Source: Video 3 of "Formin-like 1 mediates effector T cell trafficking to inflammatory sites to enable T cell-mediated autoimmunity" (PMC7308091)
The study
The authors made mice lacking the actin regulator Formin-like 1 (FMNL1) and compared knock-out with control T cells in trafficking to tissues, crossing of endothelial layers and movement through narrow spaces.

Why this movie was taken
It is the control example for live imaging of actin in a channel of defined shape; a separate movie shows an FMNL1 knock-out cell. The cell is a mouse T cell with normal FMNL1, activated ex vivo, expressing LifeAct-GFP (labels F-actin) and stained with Hoechst (DNA, nucleus). It is in a PDMS microchannel 8 or 12 µm wide (which one is not stated) with a 3 µm constriction. The chemokine CXCL10 was added to the side ports of the device. Top panel: LifeAct-GFP (green) and Hoechst (blue) over brightfield (gray). Bottom panel: the LifeAct-GFP channel in pseudocolor on a gray image; no colour key is given. Spinning-disk confocal, 37°C, one image every 30 s; printed clock in min:s, 33:30 to 37:30. No scale bar in the frames.

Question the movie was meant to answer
How is F-actin distributed in the cell, relative to its nucleus, in the wider channel and at the constriction, and how does the cell behave there?

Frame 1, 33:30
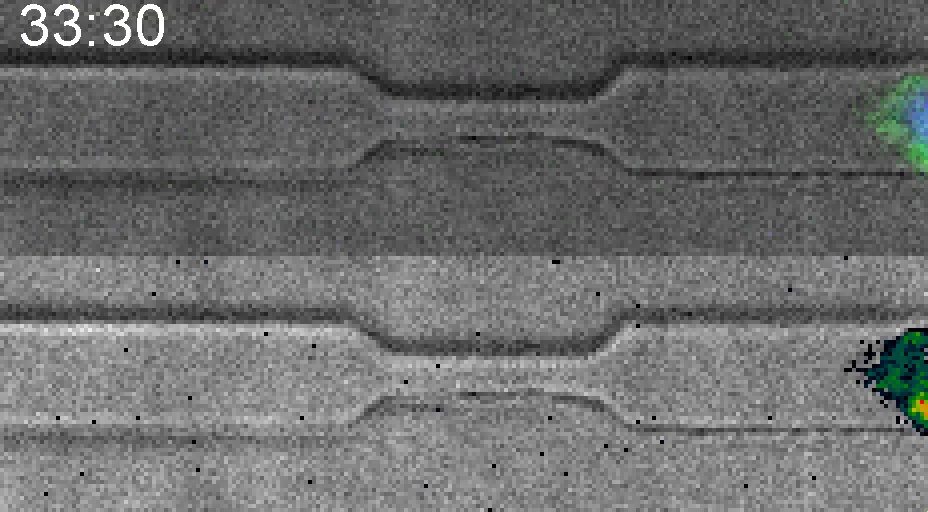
An activated T cell crawling through tissue is driven by its actin cortex: polymerisation pushes the front outward, while myosin contraction of the cortex squeezes the sides and rear. In a confining channel the cell can brace against the walls and needs little specific adhesion. Its stiffest large part is the nucleus, so a gap of 3 µm, narrower than a typical resting T-cell nucleus, tests whether actin forces can deform the nucleus and carry it through. Formins such as FMNL1 build unbranched filaments, and this cell has normal FMNL1, so it shows the baseline: where LifeAct-labelled F-actin sits relative to the Hoechst-stained nucleus before and during the squeeze.

At present the cell is only partly in view, in the wide channel, and the constriction is empty. The visible end tapers toward the constriction and contains F-actin, with the nucleus close behind it, so this is probably the leading edge, though one frame cannot show direction. F-actin also flanks the nucleus and is strongest in a patch beside it against one wall, perhaps cortex pressed there. The rear is out of view, so front and back actin cannot yet be compared. The visible part of the nucleus has not met the constriction.

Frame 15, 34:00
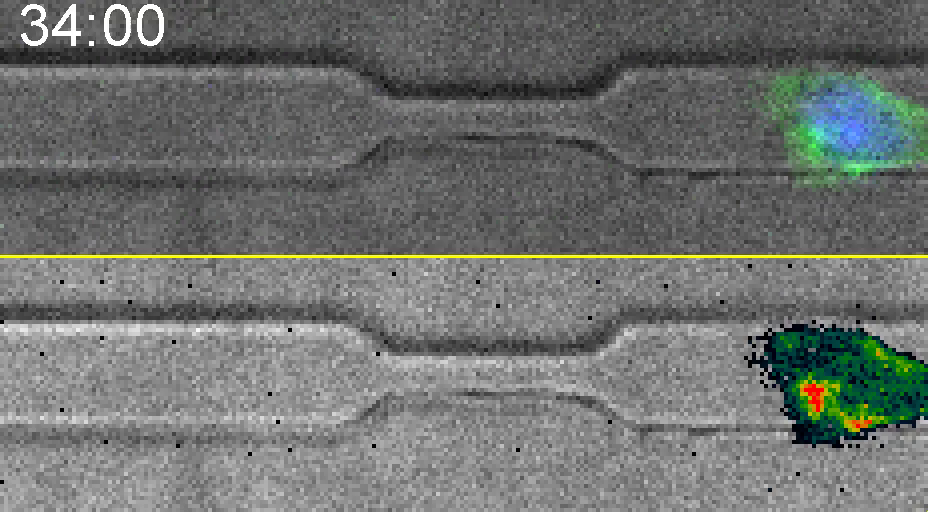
The T cell is crawling toward the constriction, which confirms that the end seen first is its leading edge. Its front advanced about 0.9 of a channel width in 30 s, roughly 14-22 µm/min depending on channel width, a brisk amoeboid pace for a T cell. The pointed front has broadened to nearly fill the channel, so that taper was a passing protrusion shape.

LifeAct is weak at the outermost edge, probably a thin, freshly polymerised protrusion. It is strongest in two patches, one between the nucleus and the front and one beside the nucleus at the wall. Wall pressing could explain only the second; the first may be a denser actin network that helps advance the cell, though a thicker region would also look brighter. F-actin also lines the narrowing flank behind the nucleus, where cortical contraction could push from behind, but the rear tip is still out of view.

The nucleus rides far forward. It is a short oval, about 1.4 times as long as wide, lying obliquely along the cell, so it is not a rigid sphere even in the wide channel. Its narrow axis is still at least about 1.4 times the gap, so it must deform to pass.

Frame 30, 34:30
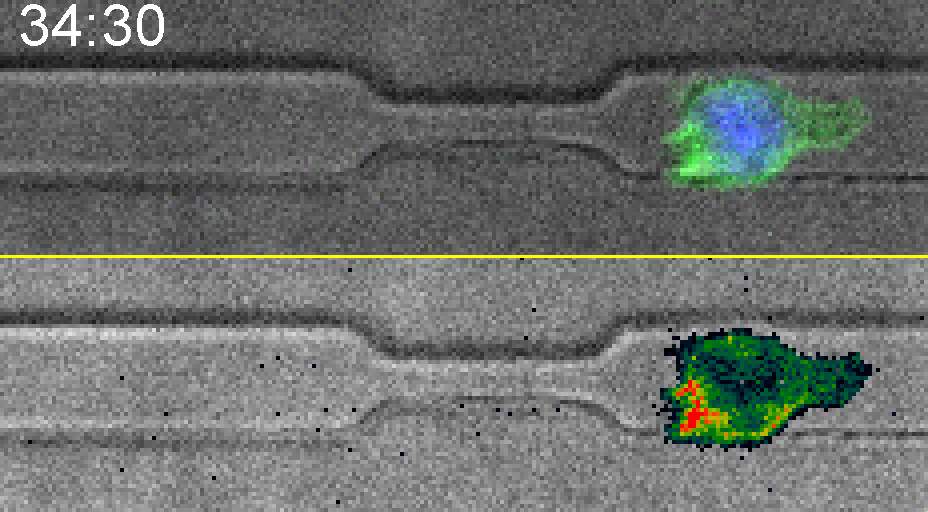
The T cell is now wholly in view and polarised like a classic migrating lymphocyte: a broad front, the nucleus just behind it and a narrow trailing uropod. The front and nucleus both advanced a little under one channel width, so the nucleus is keeping pace and speed has held steady. The channel is roughly 2.5 times as wide as the gap, which favours the 8 µm version and a speed near 15 µm/min.

F-actin is now clearly biased forward, with mean LifeAct about 1.4 times higher ahead of the nucleus than behind it. The dense patch ahead of the nucleus has grown and reaches closer to the ragged edge, consistent with active polymerisation, though folded membrane or thickness could add signal. A thinner cortical band follows the nucleus along one wall to the uropod neck, while the uropod itself is dim. Weak LifeAct does not exclude myosin contraction there, but no strong rear actin cap is present before the squeeze. The front has not entered the constriction, and the nucleus has become rounder than it was 30 s ago.

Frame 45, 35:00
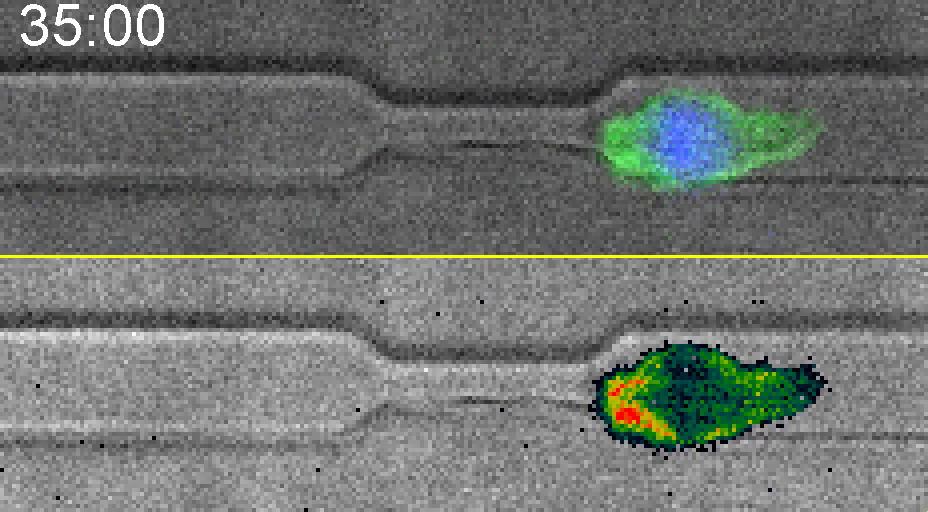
The T cell has brought its front to the mouth of the constriction and is fitting it to the gap before the nucleus arrives. The leading edge has changed from broad and ragged to a compact, rounded lobe. It advanced only about 0.6 of a channel width, nearer 10 µm/min if the channel is 8 µm, so the earlier steady speed has dropped. The nucleus moved slightly less than the front and the uropod less still, so the cell has lengthened and opened more cytoplasm ahead of the nucleus.

F-actin has spread from a one-sided patch into a band across the front, with arms reaching back along both sides of the nucleus. This network could drive the lobe into the gap, although the funnel walls may also be compacting it. Behind the nucleus, the tapering rear shows more LifeAct than before, in scattered patches and along its edge, but still less than the front. The nucleus remains roughly round and outside the gap, so no squeeze has begun.

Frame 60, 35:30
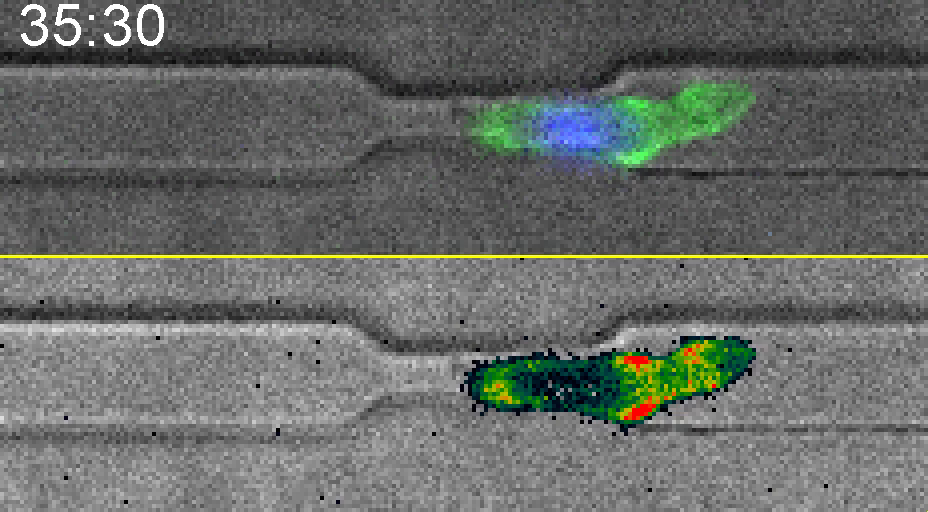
The T cell is now squeezing its nucleus through the gap, with its strongest F-actin behind the nucleus instead of ahead of it. Most of the nucleus has entered within 30 s, elongating from round to an oval about 1.8 times as long as wide, while its rear still sits in the funnel. The front advanced about 1.1 channel widths and the nucleus about 0.9, so the slowing at the mouth was brief. The uropod moved only about 0.6, stretching the cell further.

The front keeps a small F-actin patch, whereas two intense patches flank the nucleus's trailing end at the funnel walls, and LifeAct has also risen in the uropod. Mean signal behind the nucleus now exceeds that ahead by about 1.4 times, the reverse of 30 s ago. Local polymerisation, perhaps with myosin contraction, could push the nucleus from behind; FMNL1 is enriched at the rear of migrating T cells in other assays (PMC11486666), but it is not imaged here. Cortex crowded or folded at the shoulders could also brighten there, and position alone does not show force. Fluorescence blur beyond the walls prevents an exact nuclear width.

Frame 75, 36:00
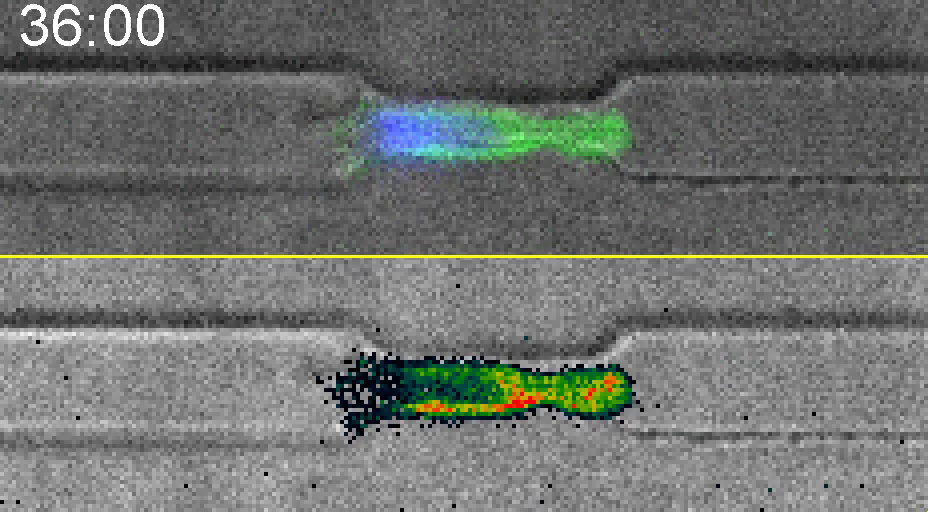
The T cell has carried its whole nucleus into the constriction in its quickest nuclear step so far, and the nuclear front is reaching the exit. The nucleus advanced about 1.4 channel widths, near 22 µm/min if the channel is 8 µm, against about 1.15 for the cell front and 1.1 for the uropod. It is therefore moving forward within the cell, using up the cytoplasm ahead of it. The gap is not stalling this cell, in keeping with dendritic cells, which slowed strongly at nuclear entry only in gaps under 3 µm (PMC4796365). The nucleus is longer, about twice as long as wide, with Hoechst strongest at its leading end. The uropod, which had lagged, has been drawn up to the entrance.

F-actin remains strongest behind the nucleus and extends along one side of it, with more in the uropod. Because this actin moved with the cell, crowding at the entry shoulders cannot fully explain the enrichment. The waist behind the nucleus is narrower than the gap, so the cell itself shapes it, perhaps by actomyosin contraction pushing the nucleus forward, though myosin and force are unseen. The front, now spreading beyond the exit, is ragged and LifeAct-poor, about a third of the level behind the nucleus, so strong pulling from a dense front network seems less likely.

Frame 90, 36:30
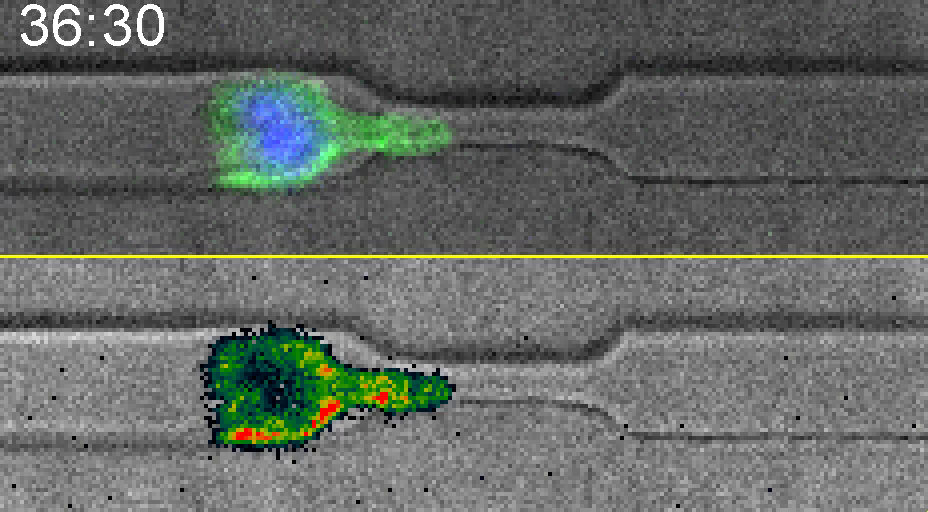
The T cell has carried its whole nucleus clear of the constriction, under 90 s after the nucleus last sat outside the entrance. Freed from the walls, the nucleus has gone from a long oval, about twice as long as wide, to a broad one about 1.4 times as long as wide with uneven Hoechst. That is within the range it showed while crawling in the wide channel, so the squeeze left no obvious lasting elongation after 30 s, as expected of a largely elastic body. Its long axis now lies obliquely across the channel, so the cell may also be reshaping or turning it instead of simply letting it spring back.

The nucleus advanced about 1.2 channel widths and the front about 1.1, while the uropod moved about 1.6, so the stretched cell is shortening as its rear catches up. The front has refilled the channel and regained some LifeAct signal.

F-actin is now strongest along one wall beside the nucleus and at the shoulder behind it, with patches in the uropod still inside the gap. Rear actin therefore outlasts the nuclear squeeze: it may be residual, or a contractile cortex now retracting the tail. Pressing against the exit wall could add to the shoulder signal.

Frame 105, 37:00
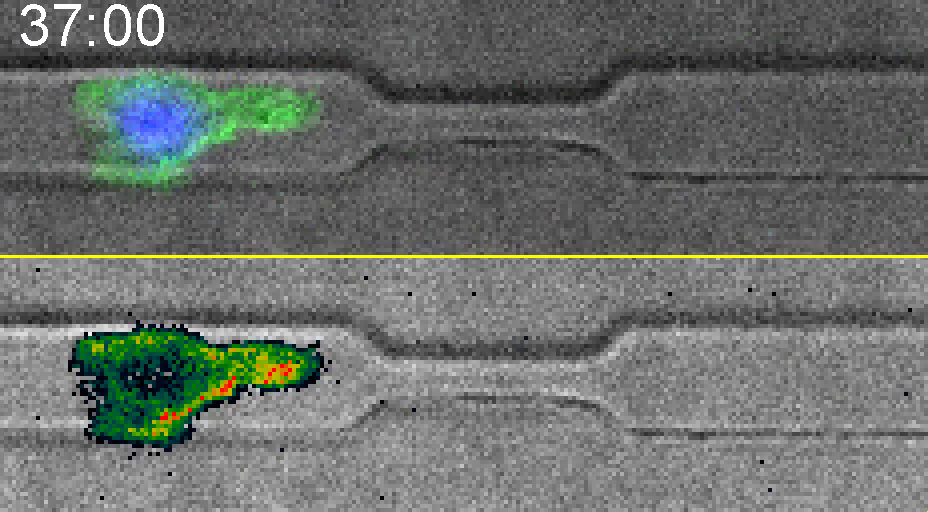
The T cell has now brought its uropod out of the constriction and is crawling as one unit in the wide channel. Front, nucleus and rear each advanced about 1.1 channel widths, near 18 µm/min if the channel is 8 µm, so the catch-up shortening has ended and passage has not slowed the cell so far. The nucleus has rounded further and its Hoechst is more even, consistent with continued recovery.

F-actin has not returned to the forward bias seen before the gap: mean LifeAct behind the nucleus is about 1.6 times that ahead. It is strongest in the uropod and along the slanting flank linking it to the nucleus, while the strong wall patch beside the nucleus has faded. Most of this flank and the uropod's bright core lie away from the walls, so wall pressing cannot explain them. A persistent cortex, perhaps contractile with myosin, is likelier, though unseen depth of the uropod may add signal. The front is LifeAct-poor and notched, with two lobes advancing near opposite walls.

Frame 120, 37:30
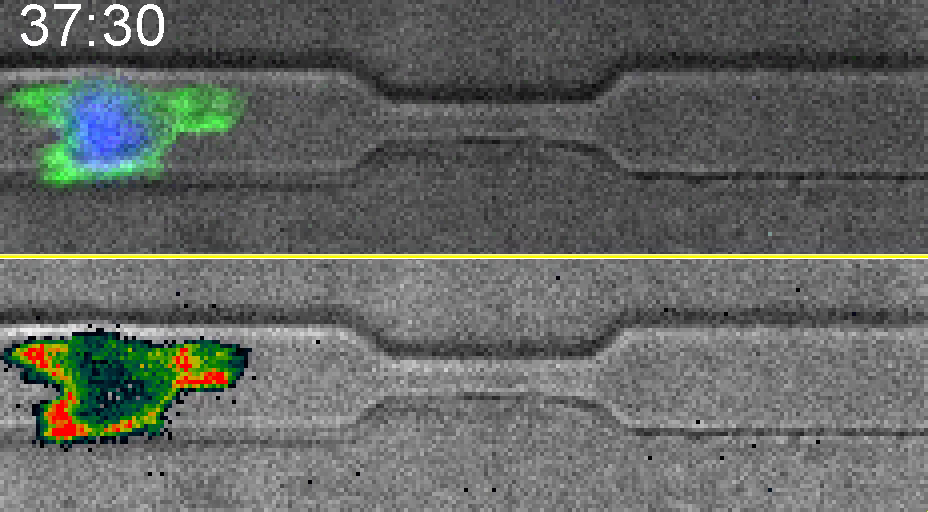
The T cell has rebuilt actin-rich protrusions at its front, now split into two lobes along opposite walls with a deep notch between them. Both lobes were LifeAct-poor 30 s ago and are now among the brightest regions: mean signal ahead of the nucleus has nearly doubled while that over the nucleus has not changed. New polymerisation is therefore likely, although thicker or folded lobes could add signal. The nucleus sits at the base of the notch.

The cell has slowed: the nucleus advanced only about 0.45 of a channel width, near 7 µm/min if the channel is 8 µm, and the lobes and uropod about 0.5-0.7, with the leading lobe just reaching the edge of view. Rival protrusions may be dividing the actin machinery and delaying a single front, but one interval cannot show this.

LifeAct behind the nucleus is as strong as it was during the squeeze, so F-actin is now enriched at both ends. The rear bias has ended because the front recovered, not because rear actin was lost. Rear actin that lasts a minute beyond nuclear exit is not tied only to moving the nucleus; it may also serve uropod retraction, or simply turn over slowly. This cell alone cannot show that FMNL1 is responsible.

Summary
A T cell moves through confinement by coupling actin-driven protrusion at the front to cortical contraction at the rear, with the nucleus as the largest obstacle. This cell crawled toward the constriction from 33:30 to 34:30 with its nucleus close behind a broad front and F-actin coming to be concentrated ahead of the nucleus. At 35:00 the front reached the gap, slowed briefly and became a compact lobe. By 35:30 most of the nucleus had entered and elongated, with F-actin now strongest at its trailing end. At 36:00 the whole nucleus was inside, having moved faster than either end of the cell; by 36:30 it was out and broad again, under 90 s after it was last seen outside the entrance. The uropod followed by 37:00. Between 34:30 and 36:30 the nucleus averaged about 16 µm/min if the channel is 8 µm wide. At 37:30 the cell slowed, with F-actin strong in two front lobes and still strong at the rear. Myosin and force were not imaged, so pushing from behind remains an inference.

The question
In the wide channel before the gap, F-actin was concentrated ahead of the nucleus, with a thinner cortical band beside it and a dim uropod (34:30). During the squeeze it was strongest behind the nucleus: mean LifeAct behind was 1.4 times that ahead at 35:30 and about 3 times at 36:00. Rear signal then stayed nearly constant through 37:30, while the front recovered to match it. The cell slowed only briefly at the mouth and passed without stalling. The movie answers clearly for this cell's distribution and behaviour. It answers only partly how normal T cells behave and whether rear actin pushes the nucleus. In the companion knock-out example, F-actin stayed stronger ahead of the nucleus through the first minutes at the gap, the nucleus entered only partly, and the cell backed out. That contrast fits a role for FMNL1, which is enriched at the rear of T cells and aids nuclear deformation in collagen (PMC11486666), but two cells cannot establish it, and the two channels may differ.

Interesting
1. The uropod was dim before the gap (34:30) but LifeAct-rich a minute after nuclear exit (37:30). Squeezing may leave a lasting rear cortex. Confidence is moderate: the uropod was similar in width and slightly longer at 37:30, so its outline does not explain the rise, but depth and focus are unmeasured. Test: compare LifeAct with a cytosolic volume marker and image myosin in straight and constricted channels.

2. The front split into two F-actin-rich lobes as the cell slowed (37:30), with the nucleus at the notch. Competing protrusions may share actin and delay a single front. The split is clear, but its link to slowing is weak: a notch was already present at 37:00 after a full-speed step, and only one slow interval was seen. The companion knock-out cell also showed a two-lobed front before any squeeze, so passage is not needed to make one. Test: track many cells, including in unconstricted channels, and activate Rac locally in one lobe.

3. F-actin favoured the same wall before and after passage (34:30, 36:30), although the two sides were nearly even at 35:00 and 35:30. A side bias may return after the squeeze. Confidence is low: uneven walls, device tilt or focus could cause it. Test: rotate or mirror the device and image in three dimensions.

